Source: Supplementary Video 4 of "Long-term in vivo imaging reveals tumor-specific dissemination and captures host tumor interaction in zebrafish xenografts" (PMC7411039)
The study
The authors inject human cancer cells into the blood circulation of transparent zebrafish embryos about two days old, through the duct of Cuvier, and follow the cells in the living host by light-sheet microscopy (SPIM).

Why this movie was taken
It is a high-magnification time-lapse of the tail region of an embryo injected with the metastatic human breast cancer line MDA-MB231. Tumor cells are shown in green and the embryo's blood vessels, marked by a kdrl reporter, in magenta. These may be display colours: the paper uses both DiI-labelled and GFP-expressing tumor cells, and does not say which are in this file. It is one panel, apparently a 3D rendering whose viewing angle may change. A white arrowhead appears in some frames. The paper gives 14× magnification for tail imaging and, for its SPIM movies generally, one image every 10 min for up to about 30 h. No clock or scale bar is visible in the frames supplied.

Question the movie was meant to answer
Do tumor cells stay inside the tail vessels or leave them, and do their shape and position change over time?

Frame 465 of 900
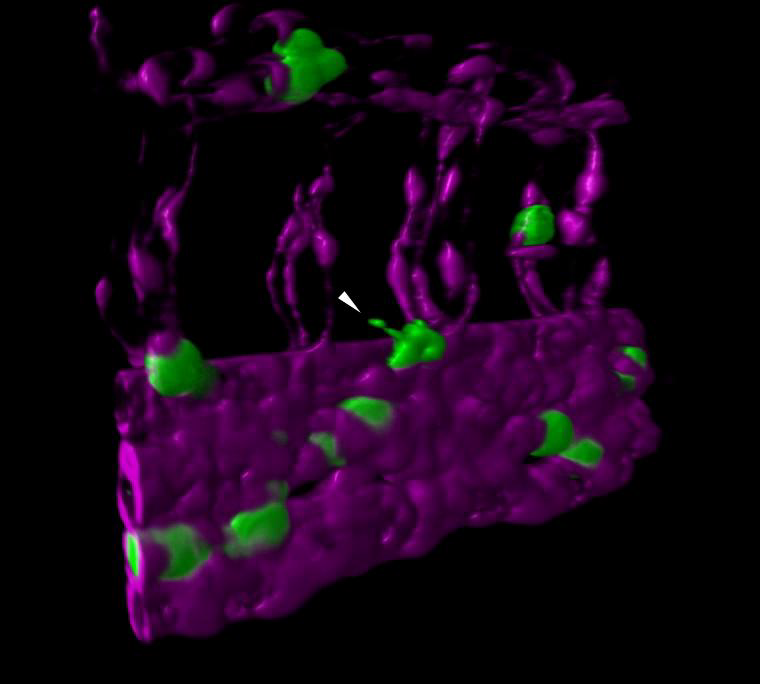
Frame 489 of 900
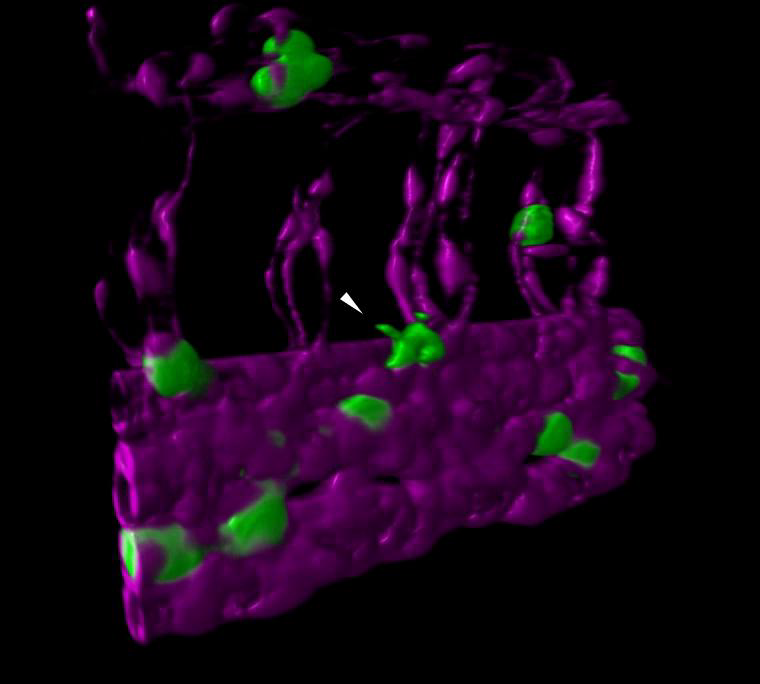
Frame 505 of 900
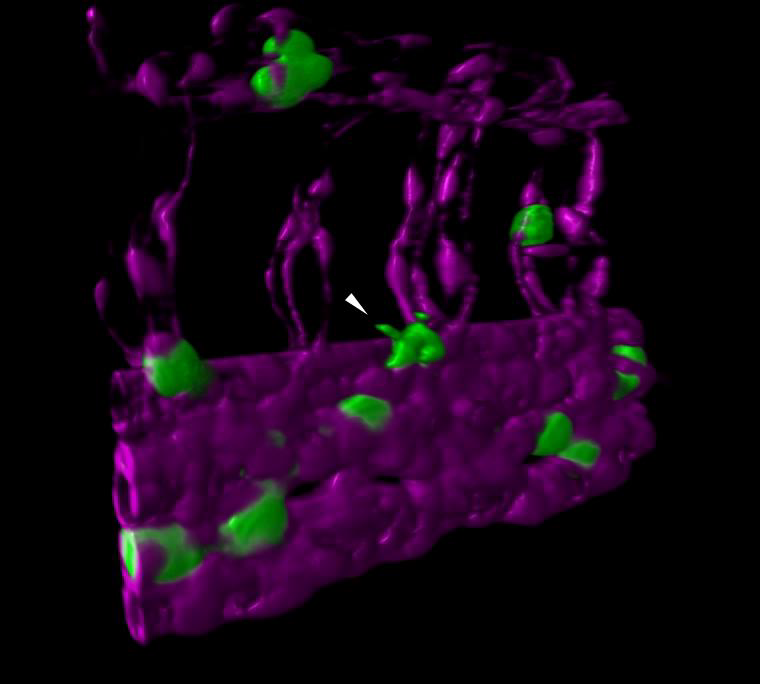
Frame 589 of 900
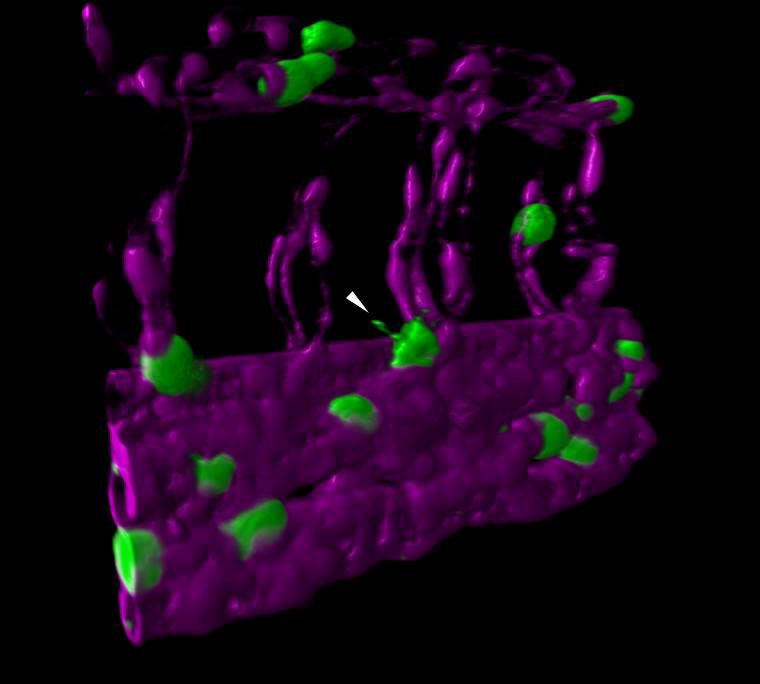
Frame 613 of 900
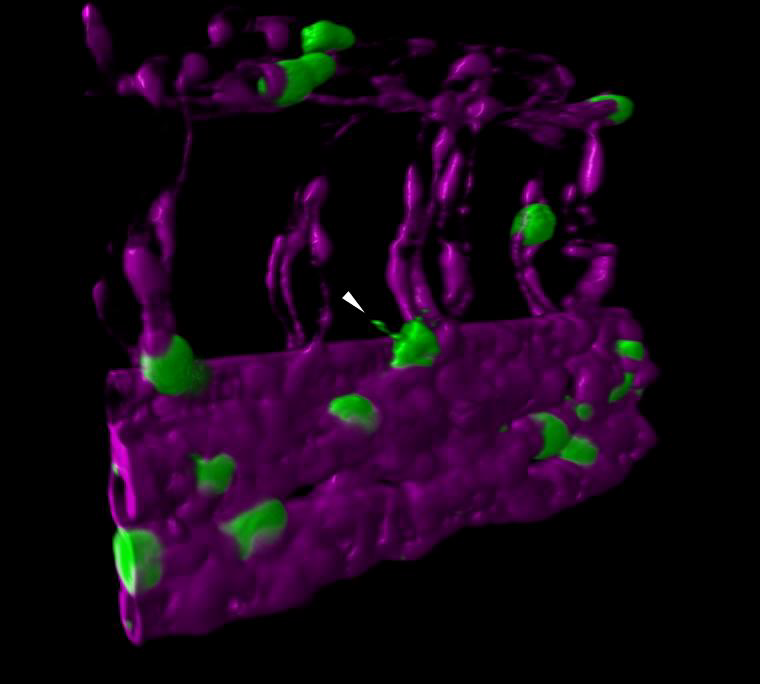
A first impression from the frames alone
The vessel above a stably lodged cell swells near the cell while its upper part thins to a thread and shows a gap. Seen: once a cell holds this base, kdrl signal caps it and the segment just above becomes broad, while the upper segment reduces to a thin line (about 465) and then a short remnant with a gap (about 740–893). Central intersegmental vessels do not fade in the same way. Established: loss of flow can cause vessel narrowing, collapse and pruning in zebrafish. Inference: the cell may plug the vessel, so the upper part regresses while endothelium accumulates or the lumen distends near the plug. Uneven labelling, depth change or a rendering threshold could mimic this.

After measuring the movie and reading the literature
Vessel thins above a stuck tumor cell
In one small tail vessel of one zebrafish embryo, a human breast cancer cell settled at the vessel's foot and, in the 3D rendering, the upper part then shrank to a thread and broke while the part next to the cell grew wider; this looks like the known withdrawal of a vessel without blood flow, but flow was not measured and this exact pattern was seen in only 1 of 5 vessels with a lodged cell.

What could not be tested comes first: blood flow, endothelial nuclei and raw image stacks are not available, so cause and mechanism are open. The repeat test went mostly against the claim: the full pattern appears in 1 of 5 vessels holding a lodged tumor cell.

The change itself is clear in the rendered images. The movie's 900 frames contain 61 different images. Tumor cells visit the base of the intersegmental vessel (ISV) nearest the cut end and leave; from frame 361 a cell is always there. The upper vessel, 17-30 pixels wide until frame 401, falls to 2.5 pixels at 477 and near zero later. Windows that move with the anatomy give the same answer: 24.8 to 3.9 pixels, while ISV3 and ISV3b stay level. It is seen at four thresholds, and the dorsal vessel beside the gap brightens. The vessel becomes a thread, then breaks, with tapered ends. Its lower part then widens from about 20 to 37 pixels, against an early maximum of 25.5. The kdrl cap is ordinary: earlier cells had it.

The proposed cause is only partly supported. One other vessel with a long-lodged cell, ISV4, also thins to a thread and breaks, but just below the cell, on the aortic side, and its gap to the dorsal vessel predates the cell. The arrowhead cell's vessel stays open. In Movie 3, two vessels with lodged cells stay continuous. ISV5 opens a gap after its cells have left, ISV2 loses its faint upper part without a lodged cell, and a cell-free strand shrinks. Vessel fading in this tail is therefore not tied tightly to a lodged cell. General poor flow or remodelling, or clipping and thresholding of a rendered volume, remain serious rivals.

The source paper does not report this. I read its text and supplement and viewed Figs 1, 5 and S4. The principle is established: beads injected by the same route blocked zebrafish brain vessels, which narrowed and were pruned in 7 of 7 cases, and obstructed mouse capillaries retract with endothelial nuclei gathering at the branch point. Ordinary ISV remodelling detaches the aortic end, which could explain ISV4 but not the vessel named here.

Verdict: a confirmed rendering-level change in one vessel of one embryo, more likely than not real regression (about 60%), with about 30% for the cell as its cause. If so, it is a tumor-cell example of known plug-induced pruning.

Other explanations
1) Regression not caused by the cell (about 30%): several ISVs in this tail show gaps or fading (ISV1, ISV2, ISV4, ISV5, leftmost strand), so poor flow in the whole tail or developmental remodelling fits. For ISV4, normal artery-to-vein remodelling, which detaches the aortic end (PMC4401649), is a direct rival; for ISV1 it is the wrong end.
2) Rendering threshold, depth or volume edge (about 35%): rendered surface, cells with flat cut faces, vessel at the edge of the volume, left end stretching (DLAV-to-base length about 245-265 px throughout, base moving 25 px after registration), upper ISV2 never complete. Against: fivefold threshold range, tapered rather than flat ends, brighter DLAV, steady ISV3/3b.
3) Other (about 5%). 
For the lower part only: distension, more endothelium or perspective cannot be separated. Wrapping of the cell by endothelium is not needed, since the cap precedes the stable cell.

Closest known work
Nearest: PMC3419171 (opened). 6.3 µm beads injected through the duct of Cuvier blocked zebrafish midbrain vessels, which narrowed and were pruned in 7 of 7 cases. Same: foreign plug, thinning, collapse. Differs: bead not tumor cell, brain not ISV, blocked flow verified. Left as new: only that a single tumor cell in an ISV may do the same, with broadening next to it (1 vessel). 
PMC5919759 (opened): obstructed mouse capillaries, 30% pruned by 21 days, pinching at one end then retraction, endothelial nuclei gathering at the branch point. 
PMC4401649 (opened): cell steps of pruning; aortic end of ISV detaches in vein formation. 
PMC8222393 (opened): endothelial remodelling around arrested tumor cells, said not to occur in ISVs. 
PMC4277486 (opened): endothelium covers tumor emboli in the caudal artery. 
Abstracts only: PMC3795766, PMC4401640, PMC8318303. Eight searches found no ISV regression after a lodged tumor cell.

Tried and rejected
My first reading that ISV4 keeps its upper part was wrong: the window pooled ISV4 with ISV5. Separate windows show ISV4 breaking below its cell. I also first gave frame 273 as a capped transient cell; no cell is there (281 is correct). First registration run ran out of memory, redone. Global dimming rejected: aorta, DLAV and ISV3 do not dim. Single threshold and fixed-window artefacts rejected. Cap as a special response rejected. Fading below the lodged cell in Movie 3 (61 to 35) not counted: the vessel with no lodged cell also fades (98 to 69) and drift is large.

